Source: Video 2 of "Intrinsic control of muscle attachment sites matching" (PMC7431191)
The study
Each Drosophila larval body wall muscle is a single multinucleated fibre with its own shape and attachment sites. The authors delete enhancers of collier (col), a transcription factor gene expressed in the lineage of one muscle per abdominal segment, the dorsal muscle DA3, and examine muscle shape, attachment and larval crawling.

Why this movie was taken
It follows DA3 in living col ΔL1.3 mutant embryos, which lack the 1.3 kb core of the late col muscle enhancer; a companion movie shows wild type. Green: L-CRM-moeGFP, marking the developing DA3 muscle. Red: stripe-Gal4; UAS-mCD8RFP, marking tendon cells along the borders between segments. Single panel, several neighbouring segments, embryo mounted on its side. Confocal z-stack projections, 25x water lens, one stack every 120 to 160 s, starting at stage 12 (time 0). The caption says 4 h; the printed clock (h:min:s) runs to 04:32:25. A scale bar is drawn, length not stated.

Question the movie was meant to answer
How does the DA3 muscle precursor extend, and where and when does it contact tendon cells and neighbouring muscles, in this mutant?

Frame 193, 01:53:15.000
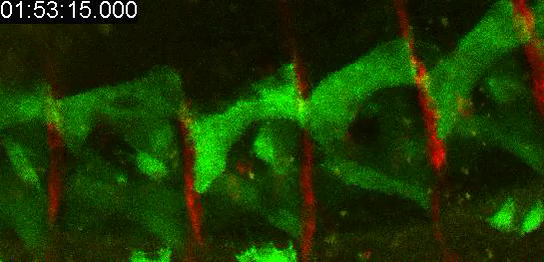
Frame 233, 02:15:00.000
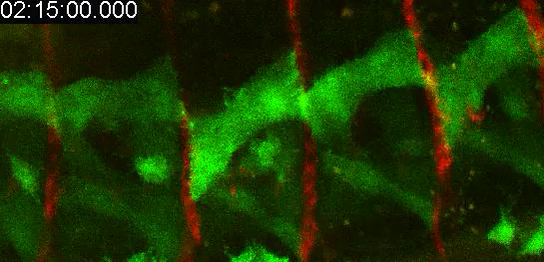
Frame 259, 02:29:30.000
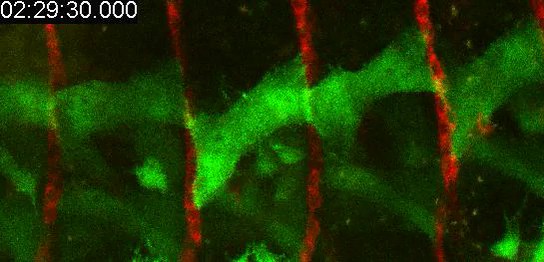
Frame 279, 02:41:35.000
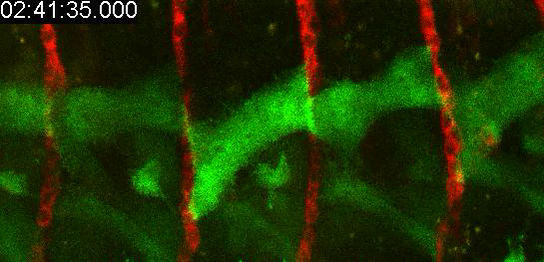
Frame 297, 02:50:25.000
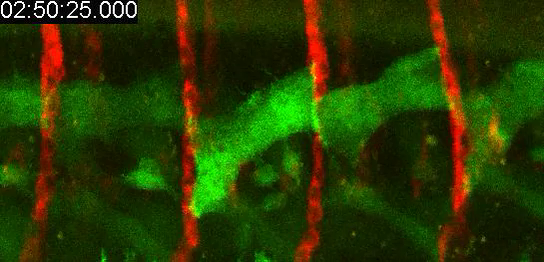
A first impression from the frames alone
Neighbouring DA3 muscles in one mutant embryo take different anterior courses, some mixed. Frames: the second and fourth become straight bands attached dorsally at both borders, while the third and fifth reach the ventral anterior site but also hold a dorsal contact. Outgrowth and posterior attachment look similar in all. Established: DA3 can become DA2-like without Col, and bifid anterior attachments occur in partial DA2-DA3 change. Inference: without the late enhancer core, residual Col may sit near a threshold, so each syncytium commits fully, partly or not at all. A forked fibre could contain nuclei with different Col states. Four muscles in one embryo cannot separate chance from segment-specific effects.

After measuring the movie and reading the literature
Neighbouring mutant muscles: some straight, some forked
In one fly embryo lacking part of a muscle-identity gene's switch, two of four neighbouring copies of the same muscle stayed straight and two forked at the front, a mix that the source paper already shows and counts.

What cannot be answered comes first. The movie has no Col readout and is the paper's only mutant movie, so the reader's threshold idea, and any segment rule, are untested here.

Each abdominal segment makes one DA3 muscle, whose front end normally attaches low (laterally) and rear end high (dorsally). The reader reported that, in one embryo lacking the late col enhancer core, neighbouring DA3 muscles took different anterior courses, some forked.

That is in the pixels. I traced the tendon borders and measured green signal just behind them, at each muscle's front end. All four mutant ends keep a dorsal contact; two of four, the third and fifth, also hold a lateral one. At frame 433 the third shows 54 (dorsal) and 133 (lateral) around a trough of 14; the fifth 40 and 66 around 19. The fifth muscle's dorsal branch is thin and near the frame edge, but runs into the muscle. In both, a broad sheet covers the border until about 2 h 30 min; then its middle clears and the dorsal foot weakens. The fourth muscle carries a ventral spur, like an aborted second branch.

In the one wild-type movie all four ends attach laterally. Three have almost no dorsal signal (ratio 0.04-0.18). The fourth is forked early (0.74), opens (0.11), and ends at 0.35, which overlaps the mutant third muscle (0.34 at matched clock time). The picture shows fine processes there rather than a branch, but this measurement goes against a clean separation.

The variability is real and already reported. Figure 4B uses two segments of this movie, one branched and one DA2-like, and draws the spur. The text says lateral contacts are stabilised in some segments, giving branched muscles, and each class is counted in embryos and larvae. Bifid DA3 attachments were shown earlier in other mutants (PMC4954755), and uneven col activation between adjacent hemisegments was called stochastic (PMC5466778).

The interpretation is partly supported. Partial DA3-to-DA2 change agrees with the paper, and 4 of 15 founder cells still transcribing col makes a threshold plausible. Mixed nuclei in a forked fibre fit this allele poorly: no syncytial nucleus transcribed col at stage 14, and no Col was detected then. Reporter brightness does not foretell forking: the third muscle is brightest, but the fifth forks without being bright. Forks also occur in wild-type hemizygotes (5.0% of embryonic, 18.3% of larval muscles), so noise remains a rival.

I score the finding as ordinary and already in the paper.

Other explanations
1. Brief residual Col in some founder cells sets the outcome (about 40%, one version of the best explanation). For: 4/15 founders still transcribe col. Against: reporter brightness does not follow outcome in this embryo. Direct test not possible here.
2. Ordinary developmental noise as main cause of the forks (about 25%). For: wild-type hemizygotes show 5.0% branched embryonic and 18.3% branched larval muscles, and 1 of 4 wild-type ends here was forked for a time. Against: 4 of 4 mutant ends keep the dorsal contact; wholly transformed muscles are 1.4% or fewer in wild type.
3. Influence of the preceding muscle (about 10%). For: the paper's contact and repulsion model. Against: only four muscles, and an alternating pattern is easily chance. Untested.
4. Fixed segment effect (about 5-10%): untestable in one embryo; the paper pools A1-A7.
5. Projection artefact or neighbouring muscle taken for a branch (under 5% for the third, about 15% for the fifth). Against: continuity in time and away from the border.

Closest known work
PMC7431191 (source, opened): same movie, same mixture, counted. Left as new: nothing in the observation; only the unanswered link between col in a founder cell and that muscle's shape.
PMC5466778 (opened, passages): numbers of nuclei transcribing col differ between adjacent hemisegments in normal DA3, activation called stochastic; DA3>DA2 in col1. It also describes transient tripartite attachment of normal DA3, with resolution depending on Col and Nau levels. Differs: fixed tissue, no enhancer deletion.
PMC4954755 (opened, passages): aop mutants with DA3 having both DA3 and DA2-like anterior attachments, edl with bifid anterior DA3 attachment, eya with partial or complete DA3>DA2. Same shapes, other genes, fixed tissue.
PMC8222376 (search result only): splitting and branching in other muscles.

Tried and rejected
Reporter brightness as a predictor: the third muscle is brightest (posterior end 158-167 against 91-98 in the fourth and 46-55 in the second, frames 193-259), but the fifth forks and its anterior end (96 at frame 193) equals the straight second (94) and is below the straight fourth (136). Depth and curvature uncontrolled; wild-type segments differ too.
Fifth muscle as fully normal: my first visual reading, dropped after the strip profiles.
Forks as exclusive to the mutant: rejected; one of four wild-type ends is forked for a time, and its late ratio (0.35) overlaps the mutant third muscle.
Fourth muscle as a plain straight band: narrowed, it carries a spur.
Splices, saturation and fading as the cause: rejected.

